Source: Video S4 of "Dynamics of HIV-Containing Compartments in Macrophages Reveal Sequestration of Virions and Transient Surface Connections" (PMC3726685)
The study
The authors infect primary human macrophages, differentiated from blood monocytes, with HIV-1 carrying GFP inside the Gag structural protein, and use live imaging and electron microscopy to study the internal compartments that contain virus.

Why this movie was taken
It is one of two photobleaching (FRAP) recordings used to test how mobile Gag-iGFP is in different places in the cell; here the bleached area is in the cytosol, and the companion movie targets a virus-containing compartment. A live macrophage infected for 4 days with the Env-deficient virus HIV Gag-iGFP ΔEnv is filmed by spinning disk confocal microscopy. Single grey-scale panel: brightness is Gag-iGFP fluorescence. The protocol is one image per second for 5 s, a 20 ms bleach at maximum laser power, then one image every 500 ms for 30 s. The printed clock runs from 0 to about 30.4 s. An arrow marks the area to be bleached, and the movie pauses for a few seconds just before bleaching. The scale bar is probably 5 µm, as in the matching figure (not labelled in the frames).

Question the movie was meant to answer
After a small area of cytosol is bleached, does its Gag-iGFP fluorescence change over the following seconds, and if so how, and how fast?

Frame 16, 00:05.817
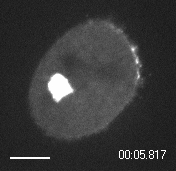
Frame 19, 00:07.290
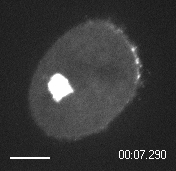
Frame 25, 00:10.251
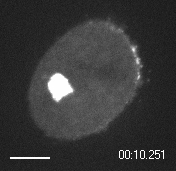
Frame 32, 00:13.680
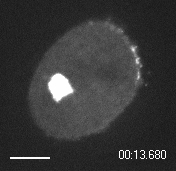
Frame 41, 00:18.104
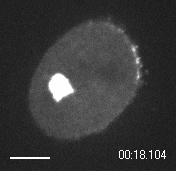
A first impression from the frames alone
Highly mobile cytosolic Gag surrounds a compartment that keeps its outline, while the companion recording shows bleached compartment Gag staying dark. Frames: the compartment keeps its angular shape and place throughout while cytosol a few micrometres away mixes completely. Companion recording of apparently the same cell, as described in the notes: a bleached tail of the compartment stays dark for the rest of the first 30 s. Inference: Gag in the compartment is probably locked into virus particles or an assembled lattice, and supply from the adjacent mobile pool is slow. The tail-less shape here suggests this movie came second, so the real compartment may extend beyond its bright part. Saturation prevents testing exchange in this movie.

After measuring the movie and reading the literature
Virus store stays locked while cytosol mixes
In the one HIV-infected macrophage shown, viral Gag protein in the cytosol refilled a bleached spot within seconds while a bleached piece of the virus-filled compartment stayed dark for over five minutes, as the authors themselves reported.

The evidence is one cell: one bleach of cytosol (S4) and one of a compartment tail (S3). Three things were not tested here: closed particles versus unfinished buds, whether tail and body are one compartment, and exchange within the clipped S4 compartment.

HIV-infected macrophages store virus in internal compartments. The first reader saw mobile cytosolic Gag around a compartment of constant outline, noted that a bleached tail in the companion film stays dark, and inferred that compartment Gag is locked and slowly supplied.

The observation holds. In S4 the cytosol spot drops to 0.43 and refills with a half-time near 1 s, to 95% of distant cytosol. The compartment outline hardly changes in 30 s, but 92% of its pixels are clipped. Over the longer S5 film, bright compartments reshape and fuse, so constancy is limited to this time scale.

In S3, with the tail followed as the compartment drifts, its excess over cytosol is 4.8% of the starting value after the bleach, 7.1% within seconds, 8.4% at about 1-3 min and 5.0% at the end. The small gain goes against strict immobility; recovering cytosol above and below, or a few per cent of exchanging label, would both explain it. Nearby cytosol refills from 0.59 to about 0.85 by 12 s, so recovery was detectable. The bleach edge never widens. It sharpens, from 2.28 to 1.99 px in 25 s and 1.19 px at 5.5 min, which shows that shape or focus changes late; a simulated 1 px spread would have widened it. I therefore withdraw my earlier five-minute diffusion limit. Late texture loss to 0.48 points the same way.

The films show the same cell, S3 first: S4 starts as S3 ends (correlation 0.97 against 0.87 with the S3 start). The angular outline in S4 is therefore partly a product of the earlier bleach.

Immobility over the observed time and slow net supply are supported in this cell. Packed virions or lattice as the cause are inferred from the paper's other cells (Fig 1C). Lysates also contain cleaved GFP (Fig S1F), which the authors argue is trapped in particles, so some label may be enclosed GFP and not lattice.

All of this is essentially published: the text and Fig 2A-B report no recovery in this compartment and fast recovery in cytosol from these recordings, and Fig 3C reports slow filling. Related work finds a membrane probe recovering in 2.7 s in such compartments while Gag-GFP accumulations stay stable. What remains is film order and a one-cell bound of about 4% refilling. Interest is low.

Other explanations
1. Clipping gives the stable outline: true for S4 on its own (92% clipped); does not explain S3 (about 8-11% clipped). 5%.
2. The tail moved out of focus: it vanishes between consecutive real frames at the bleach with a round footprint, while body texture stays correlated 0.98-1.00 to 30 s. Under 2%. But texture falls to 0.48 by 5.5 min, body signal falls to 166 from about 180, and the edge sharpens, so late focus or shape change is real and weakens the 5 min value.
3. Tail and body are separate compartments: untested; 5-10%. This would remove the evidence for immobility across the edge, not that for slow supply from cytosol.
4. Photodamage fixed the tail: untested for the compartment; cytosol given the same kind of pulse recovers. Under 5%.
5. Different cells or opposite order: image match against it. Under 2%; no metadata.
6. The mobile signal is free GFP: a 31 kDa GFP band exists in infected lysates (Fig S1F), which counts for it; nuclear exclusion (Fig S2) counts against free GFP in the cytosol. About 5%.
7. A small fast exchanging fraction in the tail, 2-4%: not excluded; imperfectly subtracted recovering cytosol above and below explains it equally well.

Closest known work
Nearest: PMC3726685 (source, opened), same finding from the same recordings; left over are only film order and a numerical bound from one cell.
PMC3751737 (opened): in macrophage HIV assembly compartments the membrane-binding probe PH-GFP recovers with half time 2.7 s, 70% mobile (13 cells, uninfected); Gag-GFP accumulations appear stable for over one hour. Differs: no Gag FRAP in the passages read.
PMC2766258 (opened) and PMC3386619 (opened): both cite photobleaching by Jouvenet et al. (not opened) showing no Gag exchange or recruitment at plateau-phase assembly sites at the plasma membrane. Differs: single particles.
PMC2267008 (opened), PMC11607699 (opened), PMC4069574 (opened), PMC4081785 (opened): no competing Gag FRAP result in the passages returned.

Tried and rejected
A first body mask included scale bar and clock and gave a false 40% loss, corrected in a check. The S4 compartment rim steps to 0.91 then stays flat close to far cytosol: not informative. The D bound of 1e-5 to 1e-4 in my first report is withdrawn (edge sharpens, geometry not constant). Late texture change as internal mixing: not accepted, it coincides with cell movement or focus change, but mixing is not strictly excluded. S2 texture correlation: clipping and clock digits make it unusable as a number. The 7-10% step up when S3 slows to 10 s intervals affects ring, body and cytosol alike. S5 shows bright compartments reshaping and fusing over its course, so 'keeps its outline' holds only for the 30 s of S4.

